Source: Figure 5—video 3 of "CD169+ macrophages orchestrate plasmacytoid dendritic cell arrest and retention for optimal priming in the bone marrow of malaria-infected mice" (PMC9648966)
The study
The authors use two-photon intravital imaging of the tibial bone marrow of living, anaesthetised mice to study how pDCs behave during infection with Plasmodium yoelii YM, and which cells and sensing pathways matter.

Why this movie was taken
It compares wild-type (WT, left column) with STING-deficient Sting1Gt/Gt mice (middle and right columns), all 36 h after infection; six fields in two rows. Green: EGFP in pDCs (PTCRA-EGFP reporter). Red/orange: CD169+ macrophages, labelled by anti-CD169-PE injected 16 h before imaging. Yellow dotted outlines were drawn by the authors around areas of pDCs near macrophages. The caption calls the lucent tissue in the "RL movie" bone; probably the bright yellow area, lower middle panel. Extended-focus views of z-stacks (5 µm slices, about 50 µm deep). Printed clock: 0 to about 29.5 min. The scale bar is labelled 20 µm in the frame, but the caption says 40 µm.

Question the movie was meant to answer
How are pDCs arranged and how do they behave around CD169+ macrophages in infected marrow, with and without functional STING?

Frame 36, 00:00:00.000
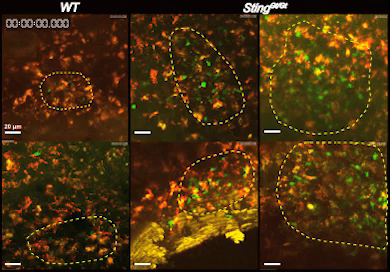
The infected marrow holds two partners in the early interferon response. CD169+ macrophages, marked by the injected anti-CD169-PE, are resident phagocytes that take up blood-borne material, including parasitised red cells. Plasmacytoid dendritic cells (pDCs), carrying EGFP, are specialised for making large amounts of type I interferon. In earlier work on this infection, STING-activated, radio-resistant macrophages primed pDCs, which themselves used TLR7; pDCs hopped between macrophages in uninfected marrow but arrested, elongated and clustered with them once infected [PMC5085251]. Losing functional STING therefore asks whether the macrophage signal that primes pDCs also governs where they gather and whether they stop.

At 36 h both partners are present in both genotypes. WT macrophages form an irregular, branching network, with about five or fewer distinct pDCs in each outline, mostly faint; a brighter WT pDC lies outside the lower one. The Sting-deficient outlines each hold roughly 13 to 32 distinct pDCs, and three of the four are clearly larger than either WT outline. This looks like more extensive clustering without STING rather than failure to gather, although in the upper right field many pDCs occupy a macrophage-poor stretch. Fields vary, the authors chose the outlines, projected depth means overlap need not be contact, and one time point cannot show arrest.

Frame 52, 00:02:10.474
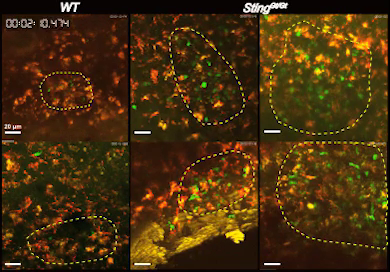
The pDCs lacking functional STING are already remodelling and probably crawling, while the macrophages around them stay anchored. In the lower right field, several pDCs have become elongated and regrouped near the upper side of the outlined area. Elongation like this is what actin-driven migration produces. Beside the bone, pDCs among the macrophages change shape and shift by about a cell width or less, which could be probing of neighbours rather than travel. Not all are mobile: the bright, round pDC in the middle of the upper middle field holds its place.

The few WT pDCs remain almost where they were, consistent with retention near macrophages, but they are faint and two minutes is too short to call them arrested. The macrophage network barely changes in any field, as expected of resident cells, so tissue drift is unlikely to explain the pDC changes. Cells moving through the projected depth could still mimic some of them.

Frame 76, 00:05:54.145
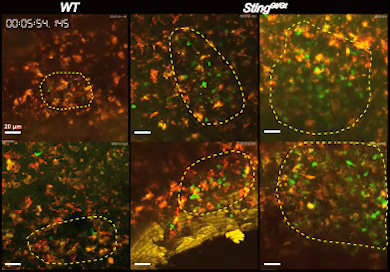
A few pDCs lacking functional STING are now actively migrating, which supports the earlier suggestion of crawling. In the lower right field, a pDC near the top of the outlined area starts stretched out, draws itself into a compact body, lengthens along a new axis and ends deeper among the macrophages. Such extend, contract and turn cycles fit actomyosin-driven amoeboid movement. It travels nearly nine-tenths of a scale bar in under four minutes, or about 5 to 9 µm per minute depending on which scale is right. An elongated neighbour also creeps forward, by about 0.4 of a bar, and a pDC near the right margin gathers up and stretches along a new axis.

These are the exceptions. The two pDCs below that neighbour hardly move, the upper right pDCs mostly shuffle locally, and the bright upper middle pDC reshapes slightly in place. Most pDCs without STING are therefore as local as the faint WT pDCs, which again barely move, so arrest does not appear to need STING. Macrophages stay anchored in both genotypes, probably serving as fixed partners that pDCs hold, visit or leave.

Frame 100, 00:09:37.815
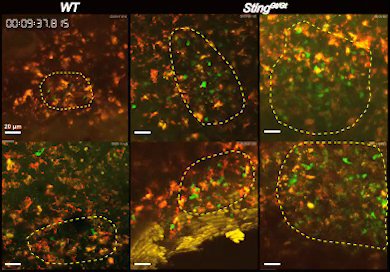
The pDCs without functional STING keep remodelling, but most of that activity stays local. In the lower right field, the earlier crawler slows, covering only about a third of a scale bar while it bends among the macrophages on the left of the outlined area, as if it had found something to hold. Another pDC there stretches alongside macrophages on roughly the same ground. The elongated pDC near the top gains about a quarter of a bar, and the two pDCs below it keep the places they have had since the start. Protrusion without much travel suggests cells probing the macrophages they have reached. Beside the bone, the bright pDC cluster stays with its macrophages and only its outline changes, so pDCs can remain near macrophages without STING.

WT pDCs in the outlined areas again hold position, while the bright WT pDC outside the lower outline extends a long process and bends almost in place. Retained cells therefore need not be inert, and displacement is a better readout of arrest than shape. Macrophages remain anchored in both genotypes.

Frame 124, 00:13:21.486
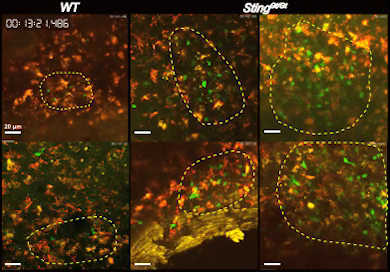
The pDCs without functional STING are cycling between contraction and extension more than they are travelling. In the lower right field, two pDCs on the left of the outlined area, the upper one probably the earlier crawler, shrink and dim over about two minutes, then extend again, the lower one along a slanted new axis. Both end within about a cell length of where they began. The pDC near the top also pushes out a long process while its body holds position. Actomyosin probably drives these cycles, and adhesion to macrophages or stroma may prevent them from becoming net movement, although partial exit from the imaged depth could add to the dimming.

Beside the bone, the pDC cluster keeps to the same macrophages, while a separate pDC at the field's edge crawls about half a scale bar along the marrow, so stationary and moving cells share this field. WT pDCs again stay put, including the bright one outside the outline, which keeps its process extended. CD169 signal beside that cell has faded to about half its starting strength although the field as a whole has not dimmed; that macrophage, or a labelled fragment of one, may be moving out of the imaged depth or being lost. The rest of the network stays in place.

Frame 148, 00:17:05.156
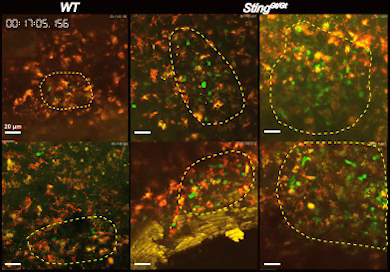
The pDCs without functional STING continue to reshape around anchored macrophages, with little net travel. Beside the bone, the bright pDC cluster changes outline yet keeps its place among the same macrophages, as expected if adhesion holds cells whose cortex is still active; the separate pDC that had been crawling at the field's edge slows and fades, probably leaving the imaged depth. In the lower right field, the elongated pDC near the top shifts only slightly. Of the two pDCs below it, the one nearer the right margin stretches toward its neighbour without moving its body, and a pDC on the left of the outlined area extends upward along macrophages. In the upper middle field, the bright pDC still holds its position.

The bright WT pDC outside the outline partly withdraws its extension, which thins as the body becomes compact almost in place. Remodelling without travel therefore runs in both genotypes and does not depend on STING. The fainter WT pDCs show no clear displacement.

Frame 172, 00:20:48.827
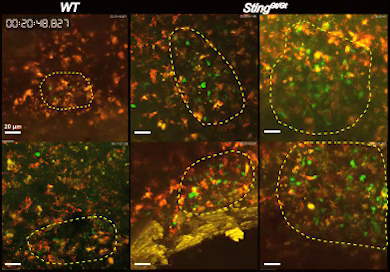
Several pDCs without functional STING are now contracting and turning almost on the spot. In the lower right field, the long-stretched pDC near the top swings from a slanted to a more upright axis and shortens into a compact body, drifting about a quarter of a scale bar back the way it had come. The stretched pDC below it, on the side nearer the right margin, also draws in and rounds up. The stretched shape on the left of the outlined area separates into two smaller bodies, probably two pDCs that had overlapped. This is probably the retraction phase of the actomyosin cycle, which yields little progress without firm traction at the front. In the upper right field, by contrast, a pDC slides about a third of a bar along one macrophage to the edge of the next, so some cells still change partners.

Beside the bone, the pDC cluster stays with its macrophages, and the bright upper middle pDC again holds its place. The bright WT pDC outside the outline rounds further, and a faint WT pDC inside that outline creeps by about a tenth of a bar. Rounding therefore occurs in both genotypes and cannot by itself indicate arrest. The macrophage network remains anchored.

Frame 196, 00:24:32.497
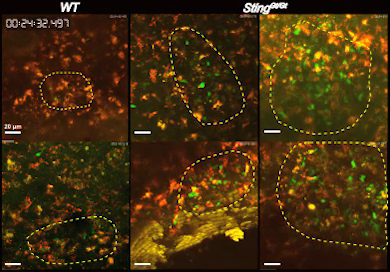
Some pDCs without functional STING have swung back from contraction to extension, again mostly in place. In the lower right field, the compact pDC near the top lengthens upright, and the two pDCs below it keep their positions. Near the right margin, a pDC retraces nearly half a scale bar to the place it held earlier, so its movement is a local excursion rather than an escape. In the upper right field, a pDC brightens among the dense macrophages at the top of the outline, although pDC signal rises across that field, and two others stretch toward one macrophage, so pDCs without STING still engage macrophages.

The bright WT pDC outside the outline briefly regrows a thin, slanted process without moving, so this cycle probably does not require STING. Other WT cells are harder to follow: in the upper outline all but one have faded, and in the lower a pDC has become distinct about half a bar from another that has faded, probably a second cell though possibly the same one moved. The lower WT field is dimming, which limits what can be said about WT arrest. Beside the bone, the pDC cluster keeps its place, and macrophages remain anchored.

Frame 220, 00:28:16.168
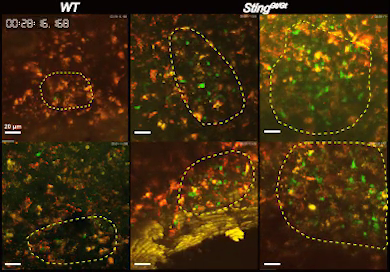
The pDCs without functional STING keep combining slow crawling with close engagement of macrophages. In the upper middle field, a pDC left of the outlined area that had held its place flattens along its path and advances by about a quarter of a scale bar, or roughly 1.5 to 3 µm per minute depending on the true scale. Its steady course against anchored macrophages suggests real migration, slower than the earlier crawler, and shows that a stationary pDC can restart. The bright pDC inside that outline stays put. In the upper right field, two pDCs brighten and extend until their signals nearly bridge around one macrophage, the kind of close pairing expected if STING is dispensable for contact, although depth overlap could mimic it.

In the lower right field, the upright pDC near the top broadens at its base while keeping a narrow tip, probably regaining adhesion. The bright WT pDC outside the outline keeps its body in place while its thin process fades along with the rest of that field. The WT pDCs still visible in the outlined areas remain local, as do most pDCs lacking STING.

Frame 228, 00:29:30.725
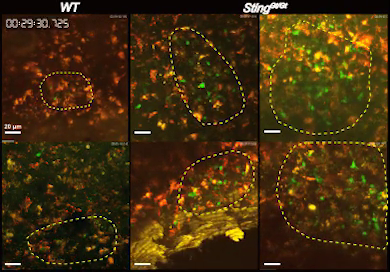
The pDCs change little in these last 75 seconds, mostly adjusting their shape in place around anchored macrophages. In the lower right field, the upright pDC near the top keeps a broad base and narrow tip without turning or leaving. The bright upper middle pDC alters its outline but holds its ground, and the slow crawler left of that outline shifts only slightly and looks more compact. Beside the bone, the pDC cluster stays with the same macrophages, and in the upper right field two pDCs still press around one macrophage.

The bright WT pDC outside the outline also remains in place. Over the half hour, a few pDCs lacking functional STING travelled, but most stayed local, as the few WT cells did, and they did so in more populous clusters. STING therefore seems dispensable for pDC arrest, and its loss goes with larger gatherings; why is not shown. The whole animal lacks functional STING, so the responsible cell cannot be identified here.

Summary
In infected marrow, CD169+ macrophages form a fixed network around which most pDCs stay and a few crawl. Earlier work found that STING-activated macrophages prime pDCs for type I interferon production and that infection makes WT pDCs arrest and cluster with macrophages [PMC5085251]; this movie shows cell behaviour, not signalling. The few trackable WT pDCs stay local: a bright one outside the lower outline grows a process by 9:38, rounds by about 20:49 and briefly re-extends, all in place. Several fainter ones fade after about 17 minutes, as the lower field later dims.

Without functional STING, pDCs form larger, more populous gatherings, and most still hold position. The clearest traveller moves nearly nine-tenths of a scale bar between 2:10 and 5:54, slows by 9:38 and then reshapes among macrophages. A pDC crawls at the field's edge beside the bone (9:38 to 13:21), and another beside the upper middle outline waits until about 25 minutes before advancing. Others cycle in place. The cluster beside bone and the bright upper middle pDC keep their places. Actomyosin contraction and uneven adhesion probably produce this mixture.

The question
The movie answers this largely in one direction: pDCs still gather and mostly stop around macrophages without STING, and their clusters are bigger. The deficient outlines hold roughly 13 to 32 distinct pDCs, against about five or fewer in each WT outline, although some lie in a macrophage-poor stretch at upper right. Ten minutes on, 55 to 82% of pDC area in the four deficient fields is still pDC after allowing for chance overlap, against 37% in a companion movie of uninfected deficient marrow, though few cells can be followed there. Another companion movie, of WT pDCs in STING-deficient hosts, also shows many nearly stationary pDCs, so the STING that limits clustering probably acts outside pDCs. Motility differs between fields, highest at lower right. The evidence is limited by few faint WT cells, author-chosen outlines, projected depth, the scale discrepancy, and slow tissue drift of up to a fifth of a bar at upper right.

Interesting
1. Arrest and priming may be separable. STING in radio-resistant cells is needed for pDC interferon [PMC5085251], yet pDCs stop and gather without it. TLR7 signalling activates the CD11a/CD18 integrin in pDCs [PMC5693993], which could hold them independently of STING. I am moderately confident of the separation, less of the mechanism. Blocking CD11a in infected STING-deficient mice, with an interferon reporter, would test it.

2. Crawling and stationary pDCs share the same STING-deficient field, and one cell switches from stationary to crawling. This could reflect activation state or local adhesion. I am moderately confident, since movement in depth could mislead. Tracking each cell's speed in three dimensions against its distance to macrophages would test it.

3. Larger clusters without STING could mean that primed WT pDCs normally leave, or that more pDCs are recruited when priming fails. This is a guess; the clusters had already formed when imaging began. Photoconverting pDCs before infection and counting those that stay or arrive would separate the two.

4. A rounded body in the lower right field carries signal in both channels and stays put throughout. It could be a macrophage holding pDC material, an overlapping pair or an autofluorescent cell. Its persistence is clear, its identity uncertain. Single-slice inspection, spectral imaging and unlabelled control mice would separate these.

